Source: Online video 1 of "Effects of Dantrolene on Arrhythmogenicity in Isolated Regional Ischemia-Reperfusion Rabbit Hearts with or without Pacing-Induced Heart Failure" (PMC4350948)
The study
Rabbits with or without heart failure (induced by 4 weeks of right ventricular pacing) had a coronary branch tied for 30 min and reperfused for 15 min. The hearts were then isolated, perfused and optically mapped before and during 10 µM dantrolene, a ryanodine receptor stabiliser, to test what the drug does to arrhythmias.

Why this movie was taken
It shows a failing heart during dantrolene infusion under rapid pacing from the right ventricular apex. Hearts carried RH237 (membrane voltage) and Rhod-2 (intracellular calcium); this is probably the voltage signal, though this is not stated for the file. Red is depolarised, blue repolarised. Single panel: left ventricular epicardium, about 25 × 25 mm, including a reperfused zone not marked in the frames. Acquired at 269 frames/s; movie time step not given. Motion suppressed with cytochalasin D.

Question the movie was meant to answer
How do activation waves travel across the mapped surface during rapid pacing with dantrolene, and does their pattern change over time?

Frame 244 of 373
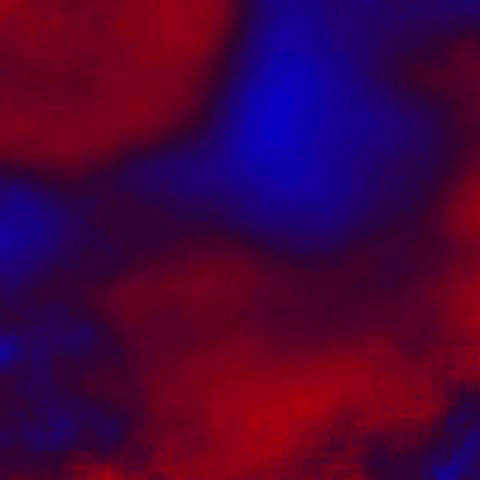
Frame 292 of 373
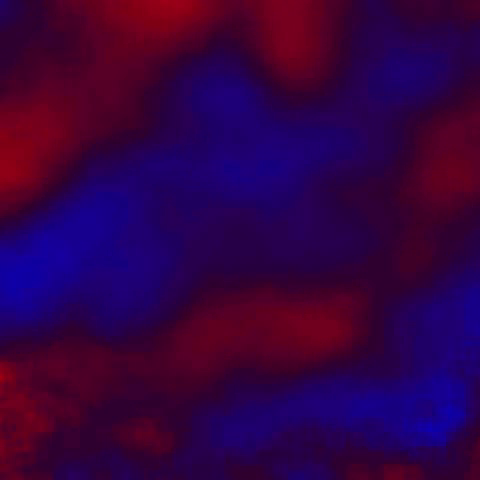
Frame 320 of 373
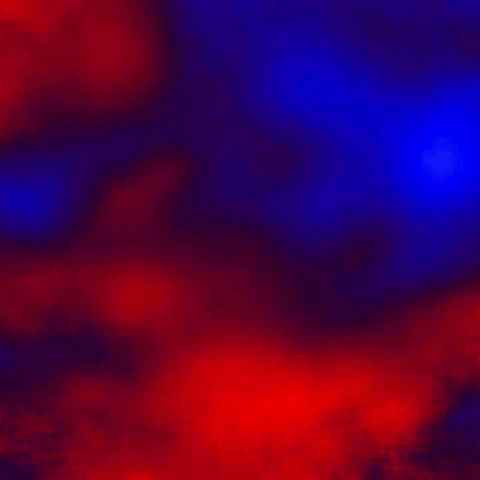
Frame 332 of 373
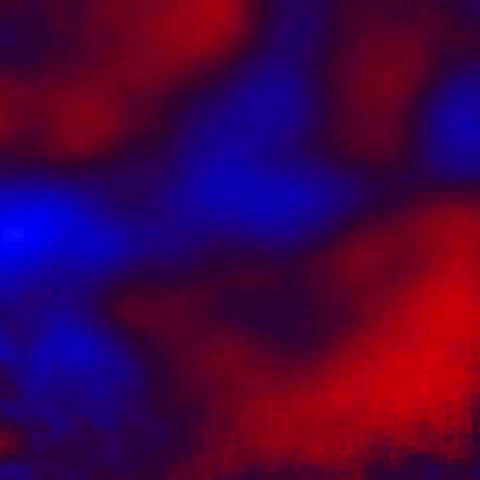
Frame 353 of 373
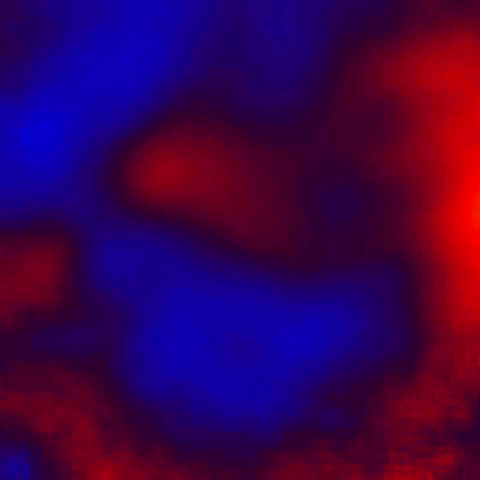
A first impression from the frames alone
Two consecutive beats reach nearly the same broken two-patch pattern, but one sweeps the surface and the other's inner limb dies. Seen: at frame 266 (beat six) and frame 309 (beat seven), an entry-margin patch and a smaller basal-middle patch are joined by a weak bridge, with lateral muscle strongly repolarised. By frame 277, beat six has spread through the middle. By frames 319-320, beat seven's basal-middle patch has faded and the surviving activation is apical. Inference: the middle fired around frames 224-234 on beat five but around 277-287 on beat six, so beat seven met it after less recovery. This near-matched pair gives an unusually direct view of propagation at the success/failure threshold. Smaller patch size, stronger front curvature or different deep-layer input are alternatives.

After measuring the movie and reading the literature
One heart wave spreads, the next one stalls
In one failing rabbit heart sliding into fibrillation, two successive electrical waves briefly make a similar two-patch pattern; the first spreads over the surface and the second stalls, having arrived 10-20 milliseconds sooner after the tissue ahead last fired, which is a likely but unproven reason.

During the slide into fibrillation in one failing heart, two successive waves come from the upper left and split into an entry-side patch and a basal-middle patch joined by a bridge. Beat six then fills the middle and reaches the lateral edge. Beat seven stops: its red area in the basal two thirds falls from 118 to 93 mm2 while beat six's grew from 68 to 275. The basal-lateral patch fires in 92-95% of points on beat six and in none on beat seven, whatever threshold or smoothing is used. The divergence is real, but it is one pair.

Two details change. The patterns are similar, not nearly identical (best match about 0.8, frames 304-306). And the apical activity at 319-320 is a new wave entering at the bottom edge at 313-315, while the left-hand patch is already shrinking. Both limbs stall.

Is shorter recovery the reason? The decisive tests, timed stimuli and transmural recording, cannot be run. A test that could be run came out mixed: over the whole movie, points with 20-30 ms since repolarisation, about beat seven's value, still fired in 92-96% of cases, so this recovery was not generally prohibitive. In favour, tissue ahead of beat seven had 10-23 ms less recovery in all three regions measured. The basal-lateral patch conducted on 5 of 5 earlier arrivals with longer recovery and failed on the single shortest. In all four movies spread fails more often at short recovery. I therefore hold recovery as the likeliest main cause at about 60%, with locally longer refractoriness needed to make it fit; that local difference is inferred.

Other influences may share. The bottom-edge wave pre-empts the lower middle but not the basal-lateral tissue. Beat six's apparent sideways speed, about 175 cm/s, allows deep input or a broad front arriving side-on. Source size does not favour the smaller-source idea; front curvature is equivocal.

The source paper already shows functional block at this border, blocked and conducting beats and opposite-side waves, and speaks of partially refractory tissue. By my alignment these two beats fall just after its mapped interval, in raw traces only. A minimum recovery interval is standard theory, as is intermittent block at a slowly recovering patch. What remains new is a measured comparison of one pair of beats: a tidy, modest example of a known kind.

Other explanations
1. Separate wave from the bottom edge pre-empting or colliding with beat seven (about 60% that it contributes in the lower middle; about 10% as sole cause). For: it covers the apex at 314-318 and resembles the opposite-side front of Fig 5d at 760 ms. Against: the left patch was already shrinking at 308-314, and basal-lateral tissue stayed blue until about 326-330 with nothing colliding there.
2. Deep or transmural help on beat six (about 40% contributing). For: at y=230 activation crosses 12.8 mm in about 4 frames, apparent speed near 175 cm/s (inference), above the paper's 46-50 cm/s at 120 ms. Against: a broad front moving down at about 42 cm/s gives the same sideways speed. Untested; a surface movie cannot decide.
3. Smaller source or sharper front on beat seven (about 20% contributing). Area: beat seven was larger at the matched time (about 119 against 95 mm2), against it. Curvature: before the bridge formed, beat seven's front was no sharper (median 0.06-0.08 against 0.12-0.15 per mm, frames 306 and 264), against it; afterwards beat six's front was flat (about -0.05 to 0) and beat seven's still convex (0.08-0.10), for it, though this may be a consequence.
4. Age of the basal-middle patch: about 17 and 14 frames at 266 and 309, a poor discriminator.
5. Image artefact (about 3%): frame doubling, compression and per-pixel normalisation cannot make a 60-frame lateral gap.

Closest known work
Nearest: PMC4350948 (source, opened). Same heart and movie, functional block near the same border, blocked and conducting beats. New here: only the comparison of beats six and seven and the recovery times ahead of each.
PMC8473906 (opened, passages): failing rabbit hearts with ischaemia-reperfusion; short-coupled pacing beats block near the reperfused border, with breakthroughs. Differs: hypothermia and rotigaptide; block tied to repolarisation gradients.
PMC1261529 (opened, passages): simulation in which a beat blocks when its diastolic interval is below a regional minimum. Same rule, no tissue.
PMC4935945 (opened, passages): simulated Wenckebach block of alternate waves at a patch with longer refractory period. Model only.
PMC6516663 (opened, passages): rabbit optical mapping of alternans before VF; no paired success/failure beats in the passages returned.
Others seen only as search openings.

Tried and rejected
Interval between consecutive actual activations in the middle: 47 against 46 frames. This resembles the reader's refuting condition, but counts only pixels that fired, late, on beat seven; elapsed time at matched arrival was used instead. At the lateral edge the same measure is even longer on beat seven (60 against 54 frames), because it fired only from the later wave. Whole-frame matching: similarity only 0.8, and diverging look-alikes occur in all movies. Recovery as a sharp general threshold: rejected by the neighbour test, which also counts firing by waves from other directions and uses non-independent points. Plane-fit speeds with large residuals discarded. Beat-by-beat test crashed once, rerun. Lateral edge on beats three and four fires partly at 8-12 frames since repolarisation (0.29-0.73), against a fixed limit there, although another wave enters from the right edge on beat four. The middle on beat three blocks at about 19-21 frames at higher thresholds, close to the 20 at which beats five and six conduct.

